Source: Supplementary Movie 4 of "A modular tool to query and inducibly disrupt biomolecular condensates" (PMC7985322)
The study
The authors work with proteins that gather into condensates or clusters in cultured mammalian cells, and test what happens when a second protein is brought to them by a chemical dimerizer. Rapamycin makes the FRB and FKBP domains bind each other.

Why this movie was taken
It tests the approach on CRY2olig, a plant photoreceptor variant that self-associates into clusters in blue light. This version, CRY2oligC9, has nine extra C-terminal residues, reported earlier to reduce its colocalization with nuclear components. Live HEK293T cells express EGFP-FRB-CRY2oligC9 (left panel, EGFP channel) and mCh-FKBP, the protein to be recruited (right panel, mCherry channel); both panels are shown in grey and show the same field. Blue light (488 nm, 100 ms every 10 s) was given throughout, starting 2 min before 333 nM rapamycin was added at t = 0 s. The printed clock runs from 0 to 510 s over 52 frames, about 10 s apart. Spinning disk confocal imaging; no scale bar is given.

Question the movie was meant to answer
Does the distribution of either protein change after rapamycin is added under continued blue light, and if so when and where in the cells?

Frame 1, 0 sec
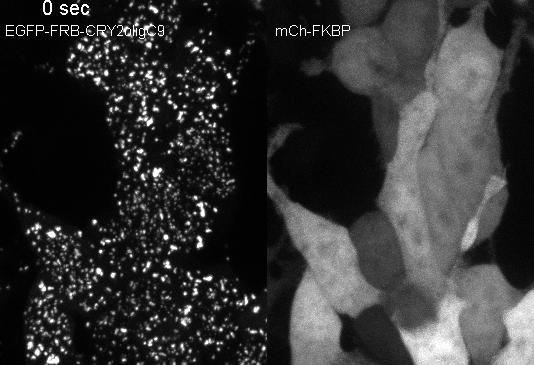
Two engineered proteins share these HEK293T cells. CRY2olig, a cryptochrome variant, absorbs blue light through its flavin and changes conformation so that molecules stick to one another; because each can bind several partners, they build multivalent clusters, which are known to fall apart over minutes in darkness. Here it carries EGFP and FRB. Its potential partner, mCh-FKBP, has no known affinity for CRY2olig and should diffuse freely until rapamycin enters the cells, binds FKBP and creates the surface that FRB recognises. The experiment asks whether FKBP then joins the clusters, and whether bringing it there alters the clusters themselves, while pulsed light keeps favouring self-association.

After two minutes of light, CRY2olig is already strongly clustered: cells are packed with separate puncta, some larger and irregular as if several had merged or stuck together, and little signal remains between them, so most of the visible protein is probably in clusters. mCh-FKBP is smooth throughout each cell, with no matching puncta, so the clusters are not detectably recruiting it at the moment of rapamycin addition. Its level differs widely between neighbours, probably from uneven transfection, so the ratio of FKBP to FRB, and hence any response, may vary from cell to cell.

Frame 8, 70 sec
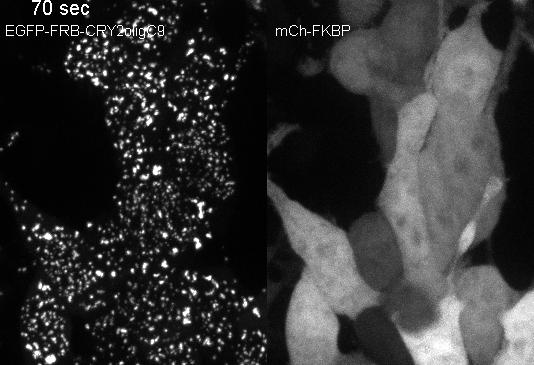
Rapamycin has had 70 s, yet neither protein has visibly redistributed. mCh-FKBP still spreads evenly through every cell, bright or dim, and no cell shows puncta matching the clusters, so any FKBP–FRB binding so far is too little to concentrate it there. The drug must first mix through the medium and cross the membrane. In other cells recruitment often takes from tens of seconds to minutes, so this is probably a delay rather than a failure. Poor access to FRB inside tight clusters is another possibility.

CRY2olig clusters are close to steady under the continuing light pulses: their number falls only slightly, their typical size does not grow, and little protein appears between them. Assembly has therefore probably levelled off during the two minutes of light before the drug. The puncta jostle, and an elongated lump along one cell edge, already present at 0 s, keeps its irregular shape and gains a small side branch instead of rounding up. That suggests clusters that stick like a gel more than they fuse like liquid drops, though out-of-plane movement could contribute.

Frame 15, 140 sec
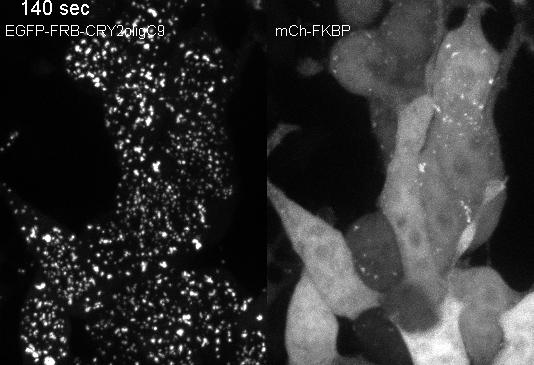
MCh-FKBP is now joining the CRY2olig clusters, so rapamycin has entered the cells and is bridging FKBP to FRB. FKBP stays smooth until about 100 s; faint puncta appear by 120 s, chiefly in the tall upper cells, then multiply and brighten by 140 s. Several match CRY2olig clusters, including the compact one mid-field and the branched body, which shows that FRB is accessible there. Recruitment is uneven: a dim round cell already has puncta while the brightest remain smooth, perhaps because abundant free FKBP both captures rapamycin and masks small local gains.

The clusters begin to loosen where FKBP arrives, almost as soon as it arrives. In the tall upper cells and the branched body, the clustered CRY2olig signal is down by about 40% at 140 s, the branched body has thinned into a chain of smaller puncta marked by FKBP, and a faint diffuse CRY2olig signal has appeared beside it. The dim round cell has FKBP puncta but has lost little so far. Bound FKBP could be blocking or solubilising CRY2olig contacts, though focal drift could mimic some losses; most clusters elsewhere persist.

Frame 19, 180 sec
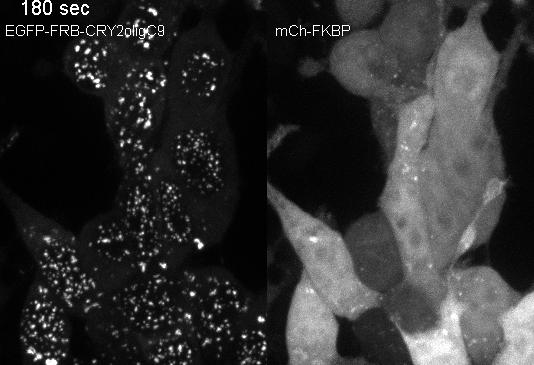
Rapamycin-driven FKBP binding appears to be dissolving the cytoplasmic CRY2olig clusters despite continued light. In the tall upper cells, cytoplasmic clusters fade mainly between 140 and 160 s, leaving a faint diffuse CRY2olig background. The dim round cell follows by 170–180 s, and the lower cells lag. mCh-FKBP puncta are a wave that passes from cell to cell: those of the tall upper cells vanish first; the dim round cell and the round upper cells are brightest at about 150–170 s and nearly smooth by 180–190 s; and new puncta have appeared in the elongated central cell and in the lower cells. The compact mid-field cluster fades in both channels, so FKBP joins and then disperses with its target. Bound FKBP probably hinders CRY2olig contacts sterically or makes the complex more soluble.

Surviving clusters occupy rounded territories matching the nuclei in the mCh-FKBP image. Nuclear clustering is not a failure of C9: in HeLa cells a nine-residue extension reduced colocalization with nuclear speckles, while clusters still formed in nucleus and cytoplasm (PMC5482817). FKBP is present in these nuclei but largely smooth; perhaps abundant cytoplasmic FKBP and FRB capture rapamycin first. This compartment difference, with in-focus nuclear clusters and rising diffuse signal, makes focal drift an unlikely explanation.

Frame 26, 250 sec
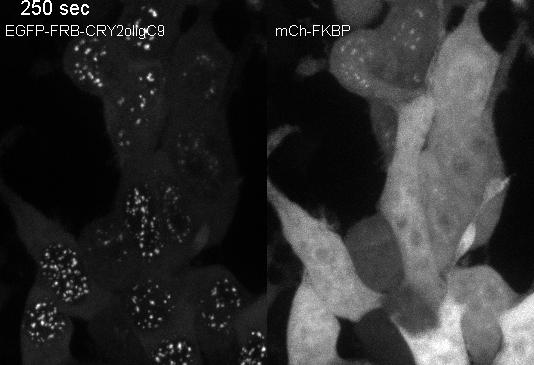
The dissolution begun in the cytoplasm now reaches the nuclei, so nuclear CRY2olig clusters are delayed rather than immune. Cytoplasmic clusters in the lower cells are half gone by about 180–200 s and nearly all gone by 210–220 s, leaving sharply bounded nuclear sets and a diffuse CRY2olig haze. mCh-FKBP puncta in the elongated central cell and lower cells vanish over the same period, as expected if FKBP leaves with its dispersing partner. The tall cells, which lost cytoplasmic clusters first, also lead in the nucleus: their clusters fade steeply from about 220 s. Neighbouring nuclei stay bright, which argues against bleaching.

A second wave of mCh-FKBP puncta now marks nuclei. In the round upper cells, smooth again at 190 s after their first wave, puncta reappear from 200–210 s and brighten to about 240 s over the surviving, probably nuclear, CRY2olig clusters as these dim. The dim round cell shows the same over its nuclear clusters at about 200–230 s, and the tall cells a fainter version. FKBP therefore accumulates before dispersal completes in the nucleus too. The lag may reflect a limited nuclear supply of rapamycin-bound FKBP, which cytoplasmic FRB could compete for, or tighter nuclear clusters; these frames cannot separate the two.

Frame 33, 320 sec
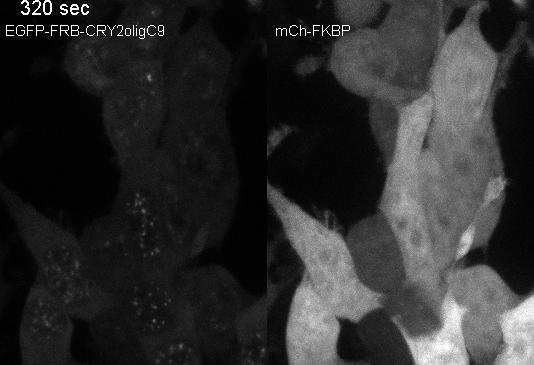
Nuclear dissolution is now the main event, and most nuclei lose their CRY2olig clusters despite continued light. The outer round upper cell is nearly smooth by about 290 s, while its neighbour keeps a few bright clusters until about 310 s; mCh-FKBP puncta disappear with the clusters. That completes recruitment then dispersal inside the nucleus. The lower right nucleus follows on a similar schedule; the two lower left nuclei lose half their clustered signal by 280–290 s and most by 310–320 s. Over the clusters in these nuclei mCh-FKBP rises weakly, too little to stand out by eye, and is highest as they fade. Diffuse CRY2olig rises in the outer round cell's nuclear territory as its clusters go, so at least part of the protein is released in place.

The holdouts argue against a simple rule that more FKBP means faster dissolution. Nuclei with brighter mCh-FKBP tend to lose their clusters later, as would happen if rapamycin were spread thinly over excess FKBP; two of the brightest cells, at the lower edge, still keep theirs. The dim lower central cell is an exception: it keeps many clusters and again carries faint mCh-FKBP specks after a brief set near 200 s. FKBP may be limiting there, and CRY2olig level could also contribute.

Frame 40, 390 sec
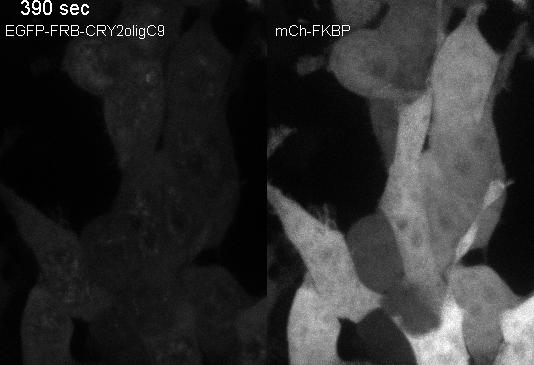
The last nuclear strongholds now give way, so nearly all visible CRY2olig clusters have dispersed in every compartment even though light still favours self-association. Clusters in the dim lower central cell and in the nucleus of the elongated cell just above it still stand out at 330 s, fade steeply by 340 s and are almost gone by 360 s. The lower left nuclei, already mostly dissolved, keep only a faint texture, and the bright cells at the lower edge keep faint clusters until about 370 s. A weak, diffuse CRY2olig signal remains, with scattered specks and fine texture whose identity is unclear. One bright cluster in an upper cell, over which mCh-FKBP was enriched until about 340 s, shrinks more slowly and is the largest remnant.

The faint mCh-FKBP specks in the dim cell disappear as its clusters melt, leaving FKBP smooth. mCh-FKBP enrichment over the elongated cell's nuclear clusters likewise peaks as they fade and then declines. Low FKBP therefore did not prevent dissolution, so the differences between cells were delays rather than resistance. Each nucleus probably had to bind enough FKBP to weaken its multivalent network; the main loss then took about 30–100 s. The haze holds steady while clusters vanish, so bleaching contributes little.

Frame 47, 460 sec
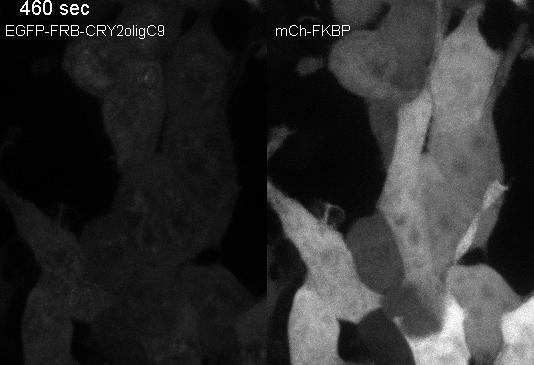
The system has settled into its dispersed state. CRY2olig does not re-cluster in the cytoplasm or the nuclei, although another 70 s should have delivered about seven more blue-light pulses. FKBP binding therefore seems to hold the clusters apart rather than disrupt them briefly, as expected if the tight FKBP–rapamycin–FRB complex stays together on this time scale. Diffuse CRY2olig keeps the same brightness throughout, so it is neither being re-collected nor measurably bleached.

The faint CRY2olig texture changes little. The brightest leftover speck, in an upper cell, flickers but is weaker overall, continuing the decline of a cluster that earlier carried mCh-FKBP. mCh-FKBP now shows no clear enrichment on it, so it is probably a slowly dissolving remnant; the finer texture could be tiny clusters, vesicles or autofluorescence.

mCh-FKBP is again smooth in bright and dim cells alike, apart from rounded dark zones that are probably nucleoli. Smooth does not mean unbound: most CRY2olig probably now diffuses with FKBP attached. A thin, ring-shaped protrusion opens on a lower left cell, probably a membrane ruffle unrelated to the clusters, showing that the cell surface remains active.

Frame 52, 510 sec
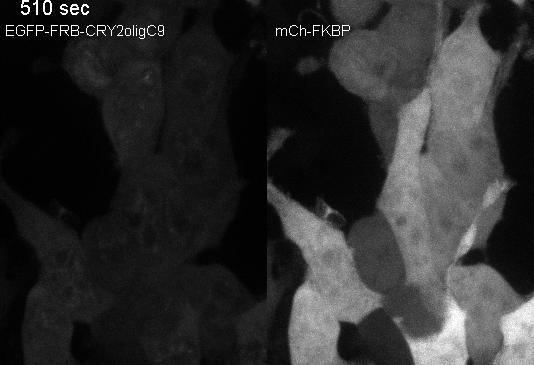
The dispersed state holds to the end of the movie: CRY2olig forms no new clusters in the cytoplasm or nuclei despite about five more expected light pulses, and mCh-FKBP stays smooth in bright and dim cells alike. The leftover speck in the upper cell flickers and is still present at 510 s, but at about a third of its brightness at 290 s; since it carried mCh-FKBP earlier, it is probably an incompletely dissolved cluster. The ring-shaped protrusion narrows and folds, as a living ruffle would.

Overall, both proteins redistribute after rapamycin. FKBP joins clusters from about 120 s, cytoplasmic clusters dissolve mostly by 220 s, and nuclear ones by about 370 s. FKBP gathers as clusters begin to fade and before they are gone, which supports bound FKBP weakening CRY2olig's multivalent contacts, probably by steric hindrance or greater solubility. This movie alone cannot separate those mechanisms, nor exclude rapamycin acting without mCh-FKBP: endogenous FKBP12 can also bind FRB with the drug (PMC3844522), so a control lacking mCh-FKBP is needed.

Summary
In blue light, CRY2olig molecules bind one another through multiple contacts and form clusters. Rapamycin links the FRB on CRY2olig to mCh-FKBP. At 0 s, clusters filled the cytoplasm and nuclei while mCh-FKBP was smooth, and neither changed visibly until about 100 s, probably while rapamycin entered the cells. From about 120 s, mCh-FKBP gathered on cytoplasmic clusters in a wave that passed from cell to cell. Cytoplasmic clusters in the tall upper cells dissolved mainly at 140–160 s and those in the lower cells mostly at 170–220 s, leaving a diffuse CRY2olig haze. Nuclear clusters outlasted them and met a second, usually fainter, wave of mCh-FKBP: in the round upper cells it appeared from 200–210 s, peaked near 240 s and was mostly gone by 280–290 s as the clusters dispersed. The last nuclei cleared by about 370 s. CRY2olig then stayed dispersed until 510 s despite continued light, apart from one slowly fading remnant. Bound FKBP probably weakens CRY2olig contacts, by steric hindrance or by raising solubility.

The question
Yes, both distributions change, and the movie answers when and where clearly. mCh-FKBP is smooth at 0 s, punctate in several cells at 140 s, punctate again over nuclear clusters of the round upper cells at 250 s, and smooth by 390 s. CRY2olig is clustered throughout the cells at 0 and 140 s, largely confined to nuclear clusters at 250 s, and almost entirely diffuse at 390 and 510 s. Cause is answered only partly. mCh-FKBP becomes enriched at CRY2olig clusters in every nuclear region examined, often too weakly to see by eye, and before those clusters are gone, which implicates FKBP; but the movie has no control without mCh-FKBP or without rapamycin, and endogenous FKBP12 could take part. Bleaching cannot explain the loss: CRY2olig signal falls only about 2–3% over the first 110 s and not at all after 390 s under the same stated light schedule. The displayed CRY2olig signal nevertheless falls by roughly 40% during dispersal, so the haze accounts for only part of what left the clusters in this plane; the reason is unclear.

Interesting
1. Nuclear clusters dissolve after cytoplasmic ones in the same cell, and FKBP arrives there later too. A cell with another CRY2olig construct (Supplementary Movie 3) also clears its cytoplasm first and keeps clusters in a rounded, probably nuclear, zone 180 s after rapamycin. The order is clear, the cause is not: cytoplasmic FRB may capture rapamycin-bound FKBP first, or nuclear clusters may be tighter. Comparing nuclear- and cytoplasm-targeted FKBP, and measuring cluster turnover by FRAP in each compartment, would separate these.

2. Individual nuclei hold their clusters for different times and then lose most of them over about 30–100 s. Those with brighter mCh-FKBP tend to go later, with one dim cell a clear exception. Excess FKBP that spreads rapamycin thinly, plus a threshold of FKBP occupancy that collapses a multivalent network, could produce this. The trend rests on thirteen regions in one field, and the threshold is a guess. Rapamycin titration with single-cell FKBP:FRB ratios would test it.

3. Clusters looked gel-like, with irregular joined lumps that did not round up, yet dissolved within minutes. Their contacts may therefore exchange continually, letting FKBP-bound molecules escape. This is tentative. FRAP before rapamycin, and dissolution compared after different light durations, would test whether clusters age.

